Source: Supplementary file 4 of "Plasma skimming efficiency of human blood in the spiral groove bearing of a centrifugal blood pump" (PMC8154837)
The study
The authors circulate donated human blood, diluted with phosphate buffered saline to hematocrits from about 0 to 40%, through a transparent pump whose impeller is levitated by hydrodynamic bearings. They film red blood cells in the narrow bearing gap to assess plasma skimming, a lower hematocrit there than in the circuit.

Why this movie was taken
It is one of six movies at different circuit hematocrits; this one is 20%. The pump ran at 4000 rpm, 5 L/min and 37 °C. A high-speed camera with zoom lens and xenon lamp viewed one groove and one ridge of the bottom bearing, without labels or fluorescence. Acquisition was at 15,000 frames/s with a 1/900,000 s shutter; playback rate and scale are not given, and many file frames are repeats. The text does not say which grey level is groove or ridge; the area with visible cells is probably the ridge.

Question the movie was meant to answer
How much of the ridge area do red blood cells occupy at this hematocrit, how are they distributed, and does this vary with impeller rotation?

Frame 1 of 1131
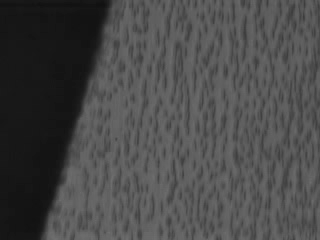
Human red blood cells are being sheared through the thin film of diluted plasma that levitates the pump's impeller. These cells are flexible, hemoglobin-filled discs without nuclei, and hemoglobin's light absorption probably gives most of their contrast here. In the circuit they make up 20% of the volume. Where blood divides into a narrow gap, cells tend to stay in the faster, deeper stream while cell-poor fluid enters beside the wall; this is plasma skimming, known from small vessels. The movie tests whether it happens over the bearing ridge, and whether it varies as the impeller turns.

At this instant the ridge, probably the lighter region, holds many separate cells with clear fluid between them. Most appear as narrow ellipses with a shared long axis, as expected of cells stretched and aligned by strong shear, though travel during the exposure may lengthen them slightly. The longer strands are probably cells overlapping or following in line; stable rouleaux are unlikely at such shear. Cells look sparser and fainter beside the boundary and more crowded farther away. The dark neighbour is probably the deeper groove, where no cells can be resolved. Cells clearly enter the gap, so any skimming is partial, but covered area alone does not give local hematocrit without the gap depth.

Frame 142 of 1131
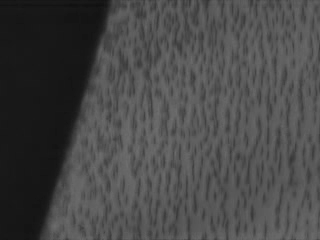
The red cell supply to the ridge is fluctuating rather than steady. Cells first stay well separated, in thin, aligned files, then crowd into an overlapping, less orderly layer with little clear fluid between them. They loosen slightly, close up again, and late in the interval drain to sparse files, the groove side clearing first. By now refilling has begun from the groove: short cells crowd beside it, while those farther in are still narrow, parallel and separate. The reversed gradient relative to the first note is therefore a stage of refilling, not a fixed feature.

One explanation is that the film deepens, first beside the groove, as the impeller turns: a thicker film would admit and superimpose more cells and shear them less. Alternatively, the groove may deliver alternately cell-rich and cell-poor fluid. A broad shaded band that swept from the groove side inward probably includes shading from the rotating impeller, so its darkness should not be counted as cells. Less than one turn may have been seen, so a link to rotation is untested, and individual cells cannot be followed.

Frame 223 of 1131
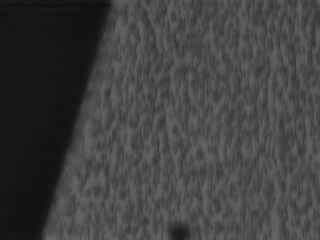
Red cells refill the ridge film, thin out partially, then crowd in again, so local cell content keeps swinging instead of settling. The refill that began beside the groove is briefly undone, then cells overlap across nearly the whole ridge and stay crowded for much of this interval. Clear fluid then reopens between narrow, parallel cells, though less than before, and by now overlap has returned.

When crowded, cells toward the boundary form a blurred, mottled layer with some rounder outlines, while many farther away remain thin and aligned. This fits a thicker, less strongly sheared film near the groove, or cell-rich fluid spilling from it; superimposed cells could also look rounder. Neither cause is settled. Swings of unequal depth could still belong to one impeller turn; the test is whether the same sequence returns on the next.

A blurred, dark round body, much wider than a single sheared red cell, appears more than once in different places. It could be a cell clump, a bubble or a mark on the impeller, and should not be counted as red cells.

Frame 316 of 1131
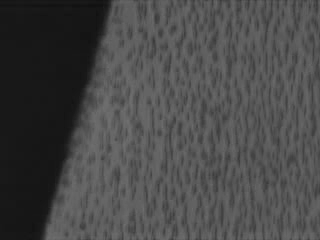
Red cells stay crowded over the ridge at first, thin slightly partway, crowd in again, and end in a sparse state much like the first note's. Clear fluid now separates most cells, with the widest gaps beside the groove and closer packing farther away. The gradient has therefore returned to its original direction, and cell cover depends strongly on the moment sampled.

Many well-separated cells toward the groove are short and rounded, while those farther in are narrower and more aligned. Overlap therefore cannot fully explain the rounder outlines in the last note. Weaker local shear is plausible, although cell orientation or focus could contribute. A locally thicker film alone should superimpose more cells, so their sparseness here suggests that cell-poor fluid is also entering from the groove, as plasma skimming would predict.

Dark bodies appear several times, each for a single view, at distances from beside the groove to far across the ridge. One mark on a steadily centred impeller cannot explain them all, but several marks at different radii could.

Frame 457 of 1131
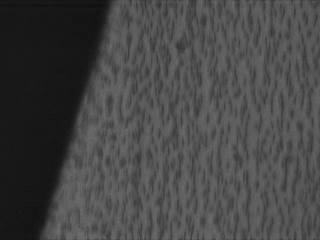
Red cells nearly leave the ridge film early in this interval, then return in unequal surges. Cover falls to its lowest yet, about a tenth to a fifth of the area, and the groove side empties before the inner ridge. By rough estimate, 20% blood only about ten micrometres deep would cover most of the area. This sparse state therefore implies a film only a few micrometres thick, a local hematocrit well below the circuit's, or both: the strongest sign of skimming so far, though brief. Short cells then return along the groove while long inner files keep clear lanes, so refilling also starts there.

Cells in the sparse state stay narrow and aligned, so crowding is not needed to orient them; shear probably is. They crowd in, thin, and crowd again with rounder outlines, and by now cover is only moderately loosened.

The later surges repeat the movie's opening in order and depth, about 376 file frames on, and dark bodies return at matching distances from the groove. One turn is 225 camera frames; with repeats, it would fill about 375 file frames. Cell cover is therefore probably locked to impeller rotation, and the dark bodies are marks on the impeller.

One small dark spot stays in place while cells stream past, so it is probably a window mark or adherent material.

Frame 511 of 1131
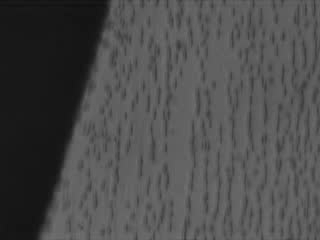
Red cells keep the ridge film crowded for most of this interval, then become sparse quickly at its end. While crowded, they form a mottled, overlapping layer with some rounded outlines toward the groove, and clear fluid opens only slightly. The drop then runs inward: a strip beside the groove clears while inner cells are still close together, and the inner cells separate into single files about two to three file frames later. By now a few cells are already re-entering along the groove edge, so the widest clear lane lies farther in. Compression may have erased some faint cells there.

This inward-moving clear zone fits a cell-poor stream entering from the groove, or a film that thins there first. In other confined flows, red cells can form trains along shared streamlines; shallow confinement or uneven entry from the groove could probably do so here.

The drop comes about 376 file frames, one impeller turn, after the sparse state that preceded the first refilling from the groove. It reaches a similar depth in the same order. That makes a chance clump or gap in the blood unlikely and ties this emptying to impeller phase.

The small dark spot is again in place, supporting a fixed mark or adherent material.

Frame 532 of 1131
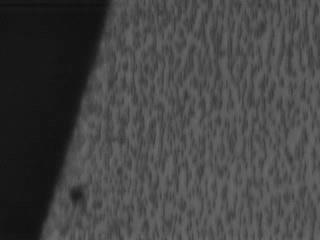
Red cells refill the ridge film from its near-empty state, thin partway, then crowd in again. Both refills lead from the groove: short cells crowd beside it while inner files keep their clear lanes, and crowding reaches the inner ridge about four file frames later. At the partial minimum, narrow cells again form parallel files, but the lanes between them stay narrower than in the last sparse state, so depletion varies in depth.

Now overlapping cells leave little clear fluid. Those beside the groove are blurred, while many farther in remain narrow and aligned, so crowding does not abolish shear alignment. A locally thicker film near the groove would explain both overlap and blur, but cell-rich inflow remains possible.

This double swing occupies only about a twentieth of a turn, roughly 0.8 ms, and the same one occurred one turn earlier. A once-per-turn tilt alone is too slow to make it. A smaller feature of the rotating impeller probably contributes; shaded bands cross the ridge as cover changes, though they do not identify it.

Wide dark bodies appear in two places, most recently near the groove, as separate impeller marks would.

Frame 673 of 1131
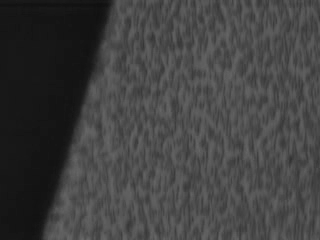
Red cells alternate between a crowded layer and a moderately thinned one. They overlap at first, separate into narrow, parallel cells with clear fluid between them, crowd again, loosen once more, and end crowded. The two thinned states fall about 70 file frames apart, similar to the spacing from the earlier near-empty state to the first of them. This is about a fifth of an impeller turn, so it is not the rotation period. The whole sequence instead repeats what the ridge did one turn earlier, including the greater depth of the first thinning. Several swings therefore fit into each turn, each with its own depth.

Wide dark bodies again appear briefly in different places, two of them beside the groove. They are probably different impeller marks at similar radii, since their separation is far less than a turn.

At both minima, cells stay much denser than in the near-empty state, so depletion is not equally deep each time. Cells near the groove remain shorter or blurred while those farther in align, consistent with weaker shear there. By now little clear fluid remains; a thicker film or cell-rich inflow could explain it.

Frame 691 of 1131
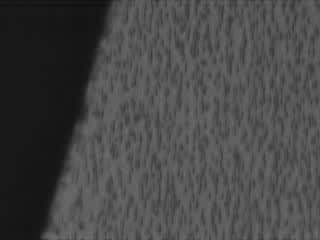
Red cells drain from the ridge film progressively this time, rather than dropping out suddenly. The crowded, overlapping layer first loosens, clear patches then open among the cells and along the groove side, and by now most cells lie separate. The decline continues through several successive views without a reversal, which suits a steadily changing film or inflow better than random clumps passing through.

The widest gaps are again on the groove side, where many cells are short and broad, while cells farther in remain narrow, aligned and closely packed. A uniformly thinning film should sharpen alignment everywhere, so cell-poor fluid entering from the groove is a plausible contributor. Depletion remains milder than in the near-empty states.

One impeller turn earlier, the film drained in the same way to a closely similar state, just before its lowest cover so far. The current loosening is therefore probably set by impeller phase, and a deep emptying would be expected within about ten file frames. Dark bodies appear near the groove and later farther in, as different impeller marks would.

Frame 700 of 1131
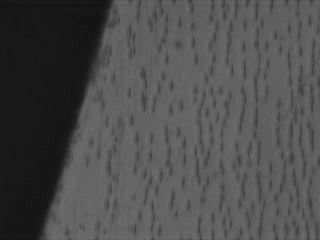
Red cells go on draining from the ridge film without a visible reversal, until the film is again nearly as empty as at its earlier sparse extremes. Depletion is ordered in space: clear fluid opens beside the groove while cells farther in are still packed, and only then do the inner cells separate into files. That sequence fits cell-poor fluid spreading inward from the groove, as skimming would predict. A film thinning uniformly would not by itself clear the groove side first, though an impeller that lowers the film there first could.

The remaining cells are mostly narrow, parallel and sharply outlined, now including many on the groove side, suggesting a thin, strongly sheared film as well. A few cells at the groove edge stay faint and blurred, probably at another depth.

The low state arrives one impeller turn after the deepest emptying so far, with similar depth and order, so the strongest depletion belongs to one sector of the rotation. A wide dark body appears once, far in, and is probably an impeller mark, while two small spots hold still as cells stream past, as window marks or adherent material would.

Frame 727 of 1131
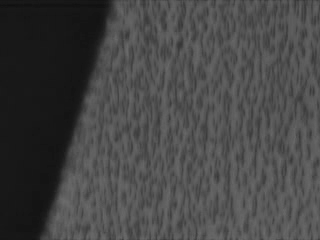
Red cells hold the ridge film near its sparse extreme for roughly half of this interval, then refill it from the groove side. During the lull, narrow cells stay in widely spaced files, with only minor fluctuation. Short, rounded cells then crowd beside the groove while long single files with clear lanes persist farther in. Crowding next extends inward, reaching the inner ridge about five file frames later, and by now overlapping, blurred cells cover nearly the whole ridge.

Emptying and refilling both began beside the groove, so the groove may deliver alternately cell-poor and cell-rich fluid. Cells cannot be followed between views, however, and an impeller that thins and thickens the film at the groove first remains possible; the final overlap suggests some thickening.

The lull and the refill repeat those of one impeller turn earlier, down to the arrival of short cells along the groove edge. Any pulses from the groove must therefore be driven by the impeller rather than by random variation in the blood. Two spots stay fixed throughout the refill, as window marks or adherent material would.

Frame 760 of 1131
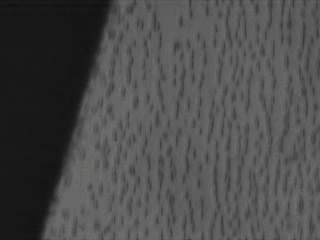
Red cells stay crowded over the ridge for about two-thirds of this interval, then drain rapidly to another sparse state, shallower than the last. During the plateau, short, blurred cells overlap beside the groove, with thinner aligned ones farther in. Clear fluid then opens widely on the groove side while inner cells remain close together. By now those inner cells form long single files, and a strip beside the groove holds few cells.

This repeats the groove-first order of the previous emptying, which suits cell-poor inflow from the groove, as in plasma skimming. Sharper cell outlines also fit a thinning film, so both probably contribute. The sparse state returns only about 50–60 file frames after the last, but it matches the movie's opening and the state one turn after it. Unequal spacing within a turn is thus part of the repeating pattern, not evidence against it.

A dark body appears beside the groove, vanishes, and another appears nearly there within about ten file frames. These are probably two neighbouring impeller marks, because the interval is far shorter than a turn.

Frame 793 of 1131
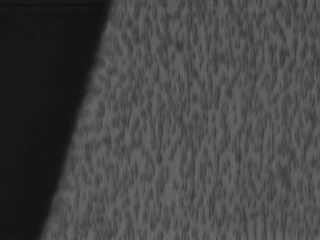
Red cells stay sparse over the ridge for about two-thirds of this interval, then refill it quickly. The lull is uneven: cover rises briefly, mainly on the groove side, before falling back to a sparse state. The widest clear lane then lies between short, rounded cells beside the groove and long single files farther in. The groove-side cells may have entered recently while the files travel along the ridge, but weaker shear at the edge could also give them that shape.

A denser patch next appears on the groove side, with shading that cannot all be counted as cells. Cells crowd the whole ridge within about ten file frames, the inner ridge lagging the groove side by about four. This supports a groove-first refill. By now groove-side cells overlap, blur and partly lose their shared alignment, while inner cells stay narrow and parallel. Cell-rich inflow together with a thickening film, especially near the groove, would fit best.

The lull and refill recur at the same impeller phase as twice before, with a dark mark and a shaded band returning as the refill starts.

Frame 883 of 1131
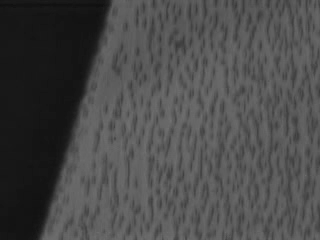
Red cells stay mostly crowded over the ridge, loosen partway, crowd again, and by now drain to a sparse state. In the partial thinning, cells separate only modestly and no wide empty lanes form, so this looks like a shallow swing in supply or film depth rather than a true emptying. Shaded bands lying along the flow sweep across the ridge around this thinning and darken cells and fluid alike, so they should not be counted as cells. A similar band passed at the same impeller phase in both earlier turns, so it comes from the impeller.

Now narrow, sharply outlined cells lie parallel with clear fluid between them, widest beside the groove and closer farther in. Sharp, non-overlapping cells fit a thinner, more strongly sheared film, while the groove-side deficit again suits cell-poor inflow, as skimming would predict. The final drop starts beside the groove and reaches the inner ridge about six file frames later, so it shares the order of the other emptyings.

The shallow swing and the deeper one keep their positions within the turn, so unequal depth and spacing are reproducible features of rotation.

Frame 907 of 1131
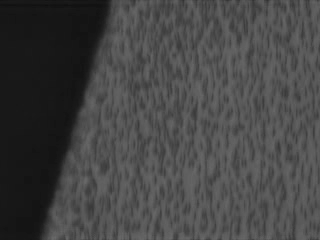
Red cells pass through two filling cycles in quick succession, both led from the groove side. The film first empties further, to widely spaced single files. Short, rounded cells then gather beside the groove while the inner files keep their clear lanes, and moderate crowding next spans the ridge. Clear fluid soon reopens on the groove side with inner cells still packed, so draining starts there too. Short cells return along that edge, and by now overlap is widespread, with blurred, broader outlines near the groove and narrow, aligned cells farther in.

This repeated order fits a groove that feeds the ridge alternately cell-poor and cell-rich fluid, with plasma skimming a plausible source of the cell-poor phases. A moving impeller surface that changes film depth at the groove first would look similar, and the final overlap suggests some thickening.

The same rapid pair of fillings occurred at this impeller phase in both earlier turns. It lasts about a twentieth of a turn, so it needs a cause faster than a once-per-turn tilt, but one still carried by the impeller.

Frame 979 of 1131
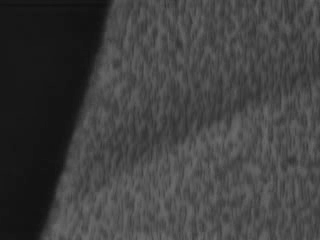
Red cells stay mostly crowded over the ridge, loosening only modestly midway before the film fills again. At the loosest point, narrow, parallel cells show more clear fluid between them, but no wide lanes or empty groove-side strip form. This is another shallow swing in film depth or cell supply. Its order is hard to see, but the groove side still leads the inner ridge by about four file frames as cover recovers, as in the deeper cycles. A shallow swing may therefore share their cause.

By now cells overlap widely while keeping much of their alignment, so shear still orients them. A broad band slanting across the flow, sharp on one side, darkens cells and fluid together and would inflate a threshold-based cell area. The same sharp-edged band passed at this impeller phase in both earlier turns, also during crowding, so it is impeller shading and crowding belongs to that phase. Dark bodies lie far from the groove and are probably marks on the impeller.

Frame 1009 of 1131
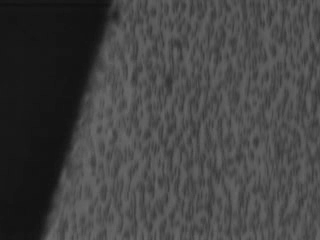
Red cells keep the ridge film crowded for most of this interval, then begin to separate at its end. The overlapping layer persists after the shaded band has gone, so that shading did not create the crowding, and the crowded phase outlasts the band's passage. Small differences among these crowded views show no clear trend in cell supply.

Now clear fluid opens between the cells, most noticeably along the groove side, where many are short and rounded; farther in they remain closer together, narrow and aligned. This resembles the early stage of the ordered drainings seen before, and again fits cell-poor fluid entering from the groove, as plasma skimming would predict. Sharper outlines suggest that the film is probably also thinning, so less overlap need not mean a lower hematocrit alone. The loosening is still mild, and whether it deepens into a near-empty state or stays a shallow swing is not yet visible.

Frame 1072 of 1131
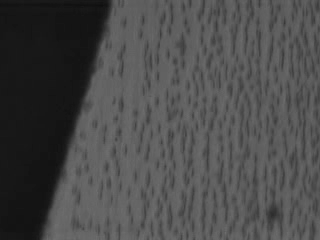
Red cells do not continue draining from the mild loosening of the last note: they close up again, stay crowded for most of this interval, and then fall quickly to a sparse state. That loosening was therefore a shallow swing rather than the start of a true emptying, so early clearing on the groove side does not by itself predict one. During the plateau, groove-side cells overlap as broad, blurred shapes while inner cells stay narrower and aligned; compression probably adds to the blur midway.

Now sharply outlined single cells flow in parallel files, sparse in a wide zone beside the groove and closer together farther in. This gradient again fits cell-poor fluid entering from the groove, as plasma skimming would predict. The crisp, non-overlapping cells also suggest a thinner, more strongly sheared film. The drop begins beside the groove and reaches the inner ridge only a few file frames later, although an impeller that thins the film there first could produce the same order.

The shallow swing and the drop come at the same impeller phases as in the two earlier turns, so phase predicts a deep emptying better than the first loosening does.

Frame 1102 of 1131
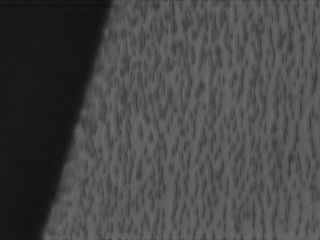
Red cells finish draining from the inner ridge, stay sparse through a short lull, then refill the film from the groove side. The inner cells, still fairly close together at the last note, separate into long single files after the groove side had already thinned. This completes the inward-running emptying and again fits cell-poor fluid spreading from the groove, as skimming would predict.

During the lull only scattered cells remain near the groove. Short, separate cells then gather along that edge while clear lanes persist between the inner files, and within about ten file frames cells crowd the whole ridge. The first arrivals add to the count before overlap becomes widespread, which favours cell-rich inflow from the groove as the opening step. Now the groove-side cells overlap and blur while inner ones stay narrow and aligned with some clear fluid between them, so the film has probably also thickened there. An impeller that deepens the film on the groove side first remains possible.

This is the third near-emptying of this depth and form, each one impeller turn after the last.

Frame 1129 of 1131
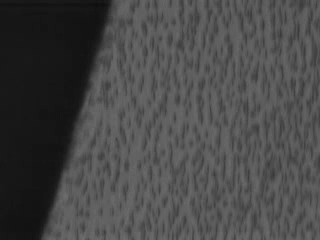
Red cells fill the ridge film further, stay crowded for most of this interval, and then begin to separate as the movie nears its end. During the plateau, overlapping cells leave little clear fluid and those toward the groove are broad and blurred, consistent with a relatively thick film. A diffuse shaded patch farther in, just before the loosening, darkens cells and fluid together and should not be counted as cell area.

Now many cells are single and sharply outlined. Clear fluid is widest on the groove side, where short cells persist, while narrower, aligned cells remain closer together farther in. This again suits cell-poor inflow from the groove together with a thinning film, and it returns the ridge to nearly the state in which the movie began, three impeller turns ago.

Across the movie, cell cover swings several times per turn and repeats almost exactly on each turn, usually from the groove side first. Cell content over the ridge therefore varies with impeller rotation. Without film depth, the movie still cannot establish how strong the plasma skimming is, or whether film thickness or pulsed inflow drives the swings.

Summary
Human red cells ride through the thin, sheared film that levitates the impeller. Shear probably stretches and aligns these flexible cells: most are narrow and parallel, even when crowded. Cell cover on the probable ridge swings about six times per impeller turn, to unequal depths, and the whole sequence repeats almost exactly every 376 file frames. One turn is 225 camera frames, which repeats would stretch to about 375 file frames, so the movie shows three turns in about 45 ms. Cover is deepest depleted at 323–340, 700–715 and 1075–1093, moderately sparse at 11–29, 135, 385–403, 511, 763–779 and 887, and crowded between, for example at 223, 613 and 989. Most emptyings and refillings begin beside the groove and reach the inner ridge about four file frames (roughly 0.16 ms) later. Cell-poor and cell-rich fluid may enter alternately from the groove, film depth may change first there, or both. The dark round bodies and shaded bands return with the turn, so they belong to the impeller, not to the blood.

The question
Largely answered for cover and rotation. By thresholding local contrast, red cells occupy about a tenth to a quarter of the ridge at the deepest depletion and about half when crowded; overlap, blur and shading make the crowded values uncertain. Distribution is uneven. In the deepest phases the groove side holds about half the cover of the inner ridge (323, 700, 1073), and this reverses briefly as refilling starts (142, 341, 717). Cover clearly varies with rotation: three successive turns superimpose, and impeller phase explains nearly all the variation. The paper's 10% movie swings with the same period and at similar phases but lower cover, and its 35% movie swings only weakly. A once-per-turn tilt cannot alone give several swings per turn. Without film depth, cover cannot give local hematocrit. If the gap were about 20 µm, as in a similar pump, that study's occupancy formula with an assumed normal cell volume would turn a cover of 0.2 into a hematocrit near 2% (PMC11345322), strong skimming, but the gap here is not given.

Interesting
First, red cells form long single files separated by clear lanes when sparse (339, 511, 715). This could reflect confinement and interactions between deformable cells, or uneven entry from the groove. The files are clear; their cause is uncertain. Comparing normal with chemically stiffened cells at known gap depths would test it.

Second, cells beside the groove are shorter and rounder than those farther in, even when well separated: their length is about 3 times their width there and about 4 times far from the groove. They may feel weaker shear or have just entered, though orientation and focus could contribute. I am confident in the pattern, less in the cause. Local velocity and gap measurements with continuous cell tracking would help.

Third, several swings per turn keep their own depths, including a rapid double filling at 135–157, 511–533 and 883–907. Some feature of the impeller, such as an uneven surface, its vanes or fast wobble, must set them, but none is identified here. Because shaded impeller features also cross the ridge from the groove side, the groove-first order cannot by itself prove pulsed cell supply. Labelled plasma and cells, filmed with gap depth and a rotor-phase trigger, would separate pulsed supply from changing film depth.

